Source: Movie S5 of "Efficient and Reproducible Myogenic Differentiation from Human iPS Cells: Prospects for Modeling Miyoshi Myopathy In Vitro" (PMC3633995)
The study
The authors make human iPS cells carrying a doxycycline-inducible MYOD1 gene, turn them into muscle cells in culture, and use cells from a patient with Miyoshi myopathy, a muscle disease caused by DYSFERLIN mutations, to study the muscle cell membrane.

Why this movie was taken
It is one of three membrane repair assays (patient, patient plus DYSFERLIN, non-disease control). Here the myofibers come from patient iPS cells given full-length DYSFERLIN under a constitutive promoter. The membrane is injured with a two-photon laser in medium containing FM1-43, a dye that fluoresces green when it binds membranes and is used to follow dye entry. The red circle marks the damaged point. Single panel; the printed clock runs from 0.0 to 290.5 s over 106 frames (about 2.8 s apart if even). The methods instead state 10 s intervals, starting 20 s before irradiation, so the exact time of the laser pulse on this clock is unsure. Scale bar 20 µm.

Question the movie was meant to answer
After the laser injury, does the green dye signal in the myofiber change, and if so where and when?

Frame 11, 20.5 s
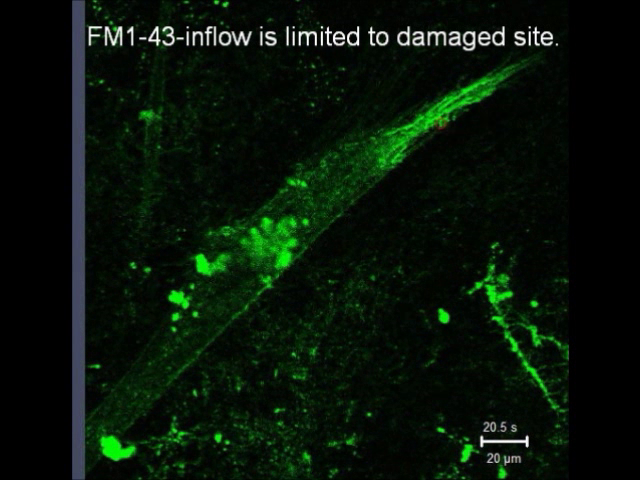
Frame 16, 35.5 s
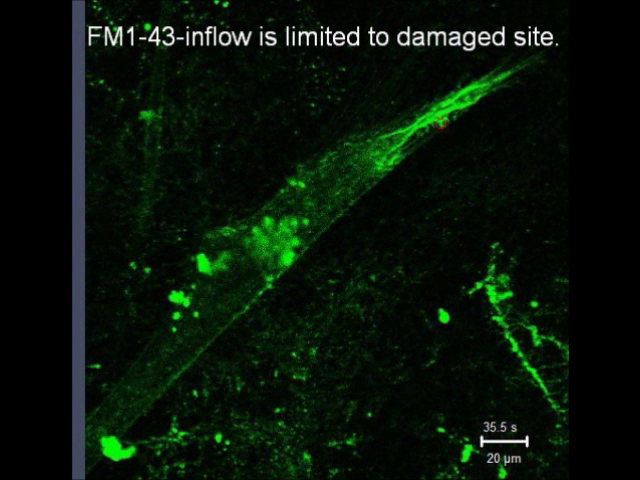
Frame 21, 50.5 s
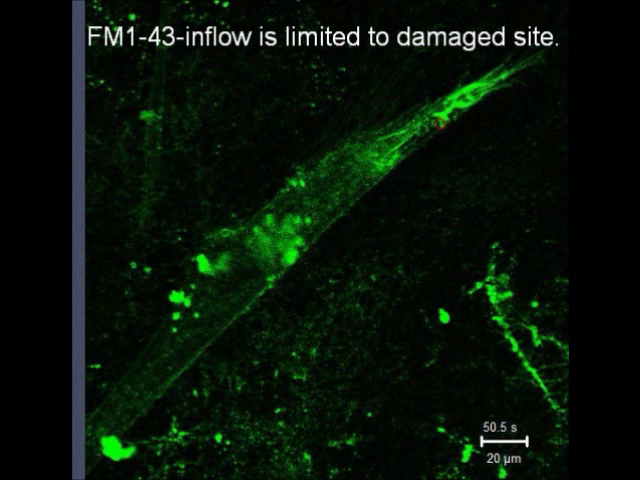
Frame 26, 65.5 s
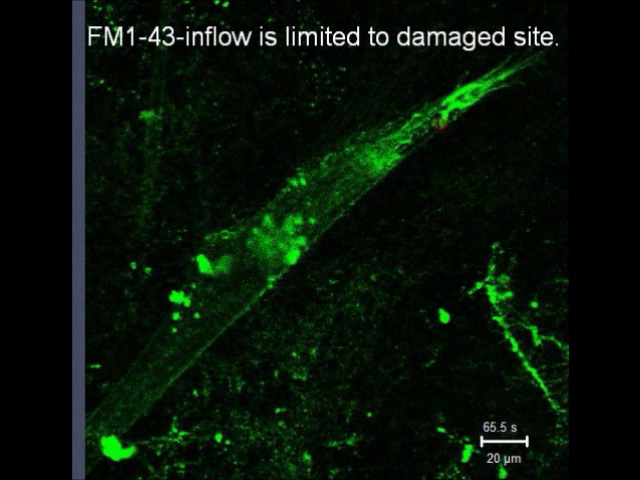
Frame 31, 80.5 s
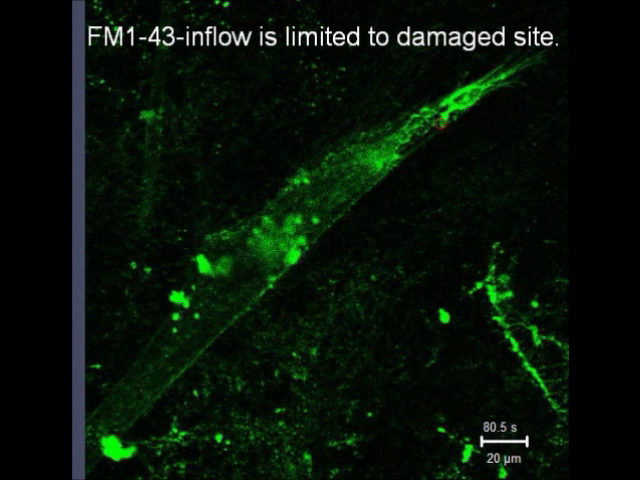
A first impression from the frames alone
Dye entry stops at a fixed internal line that later condenses into a compact focus away from the wound. Seen: at 20.5 s the labelled strands already end at an abrupt edge about 30 µm from the target. As the strands between wound and edge break up and dim, a fan-shaped patch remains centred there and becomes smaller and rounder by the last minute, without clearly moving inward. The lasting body-side maximum is therefore distant from the hole, unlike simple diffusion from a point with trapping strongest near the entry. Established: FM1-43 brightens on membrane, and calcium can make damaged muscle hypercontract into a dense clot that can limit the injured segment. Inference: the fiber may have a second, internal barrier here (a contraction clot, packed reticulum or a nucleus) that confines dye in addition to any sarcolemmal resealing. This would complicate crediting the limited spread to surface repair alone. A pre-existing membrane-rich structure that simply takes up more dye is the main alternative.

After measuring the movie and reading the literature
Wounded muscle cell shortens while dye bunches inside
In the one filmed muscle cell given a working dysferlin gene, bright dye from a laser wound stops about 35 micrometres inside the fibre and gathers into a spot there while the fibre shortens, but some faint dye signal seems to build up past that line, and the movie cannot show whether a barrier, a resealed surface or dye trapping stopped it.

What cannot be told comes first: one rescued fibre, one optical plane and one dye do not show why dye stopped where it did. Hole closure, calcium, myosin and the identity of the bright patch were not tested.

What is seen in this fibre (1 of 1) is clear. After the wound, strands fill with dye on both sides of the target. Toward the body the bright label ends 32 µm away at 20.5 s and 35-37 µm away from 35 to 140 s, sharply in most central lanes from 35.5 s. A patch stays there and shrinks from 132 to 34 µm2 while nearby strands fall from 114 to 51 grey levels and the patch goes from 105 to about 145. The first reader was right about this, except that the line moves a few micrometres, is less abrupt at 20.5 s, and the patch later drifts slightly toward the wound.

The fibre also shortens. Texture 25-45 µm away moves 2.5-5.8 µm toward the body, and features 85-95 µm away move 3-3.4 µm toward the wound by 80 s, up to 5.7 µm later. Debris moves 1 µm or less. Shortening also occurs in the patient fibre S4, far more strongly (9-37 µm), and is not evident in control S6 away from its wound. The stopping line with a stationary patch occurs in neither (0 of 2). With one fibre per condition, no effect of dysferlin can be claimed.

A second barrier is one reading, but the line leaks: signal 40-60 µm away rises after injury. In S4, a denser mass does not confine dye. The simpler reading is a front of bound dye, laid down in the first 35-65 s and then rearranged by shortening and strand breakdown. After 65 s edge and material move back together (r 0.92-0.94). Two tests limit this reading. From 20.5 to 65 s the edge advances 2-4 µm further than the material. And total dye after 35.5 s is flat only near the wound; over the whole injured region it rises 15-36%, depending on normalisation. So I do not claim that entry ended early. Shortening centres near 55-60 µm, beyond the patch, so its link to the patch is inferred.

The paper reports 'focal' uptake, shows the border in Fig 6e without comment, and measured only the damage site. Because label leaves that site while tissue moves, its fixed-site trace mixes entry with mechanics in this fibre. Nearest known is myofibril retraction after laser wounding in zebrafish (PMC3280289); this is a modest new case of a known kind.

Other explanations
1. Contraction clot or packed structure acts as a second barrier (about 15%). For: sharp edge by 35.5 s; shortening seen. Against: the stop is present before the patch condenses; signal beyond the line rises, so any barrier leaks; in S4 a far denser mass does not confine dye (60-90 µm: 98 to 209; near 100-120 µm: 90 to 174). S4 lacks dysferlin and may have a lasting supply, and inward movement of dyed material contributes, so it speaks only against a clot being sufficient.
2. Pre-existing internal membrane, such as perinuclear reticulum, takes up more dye (about 25%). For: patch stays near one material position and rounds up. Against, weakly: site not brighter before injury (49 v 52) and baseline predicts gain poorly (r 0.09-0.19); external dye would not reveal internal membrane, so this stays open.
3. Early sealing alone fixed the front (about 10%). For: small net gain in the -8 to 40 µm region. Against: wider regions gain 15-36% after 35.5 s and the edge advances until 65 s.
4. Focus or display effect (about 5%). For: body blobs change focus and fibre brightness dips near 155-230 s. Against: debris stable; texture correlates 0.75 or more between images after labelling.

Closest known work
Nearest opened: PMC3280289, laser-wounded zebrafish muscle, whose movie legend reports retraction of myofibrils at both ends. Same: fast mechanical retraction after a laser wound. Left as new: in one human rescued myotube, FM1-43 label forms a border about 35 µm away and a patch there during shortening.
PMC8877144 (opened): laser-damaged human myotubes; annexins bind plasma or internal membranes at differing distances from the wound. Different: annexin-GFP, no FM border or shortening in the passages read.
PMC3362551 (opened): laser/FM1-43 repair does not predict protection from dysferlin-deficient pathology. Same: caution about the assay. Different: other reason.
PMC7565960 (opened): dysferlin and annexin A2 at wounds; no distant patch in the passages read.
PMC3274833, PMC4639325, PMC7432481: search openings only, not opened. Eight searches plus two more (29, 30) found no report of this line and patch; classical contraction-clot work outside open access was not checked.

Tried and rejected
My own first claims, withdrawn: 'no net gain after 35 s' (fails with wider regions and bleaching correction) and 'edge step equals material movement' (fails before 65 s), both a check. Stage drift: at most 1 µm. Repeated frames: one image used per repeat. Saturation: raw maximum 249, reached late. Global brightness: debris 20.6-24.7 cannot make a threefold patch rise. Bright structure before injury: not found. Patch as contraction centre: convergence lies beyond it. Controls for tracking: S4 gives 9-37 µm movement, with one of six tracks discarded (forward-back 14.8 µm); in S6, two tracks fail late (correlation 0.3-0.4), the others away from the wound move less than 1 µm, and two tracks at the wound move 1-3 µm with correlation about 0.6 at labelling. Similar low-correlation steps exist in S5 near the wound, so the early S5 step is less secure than the later motion and the 85-95 µm motion.

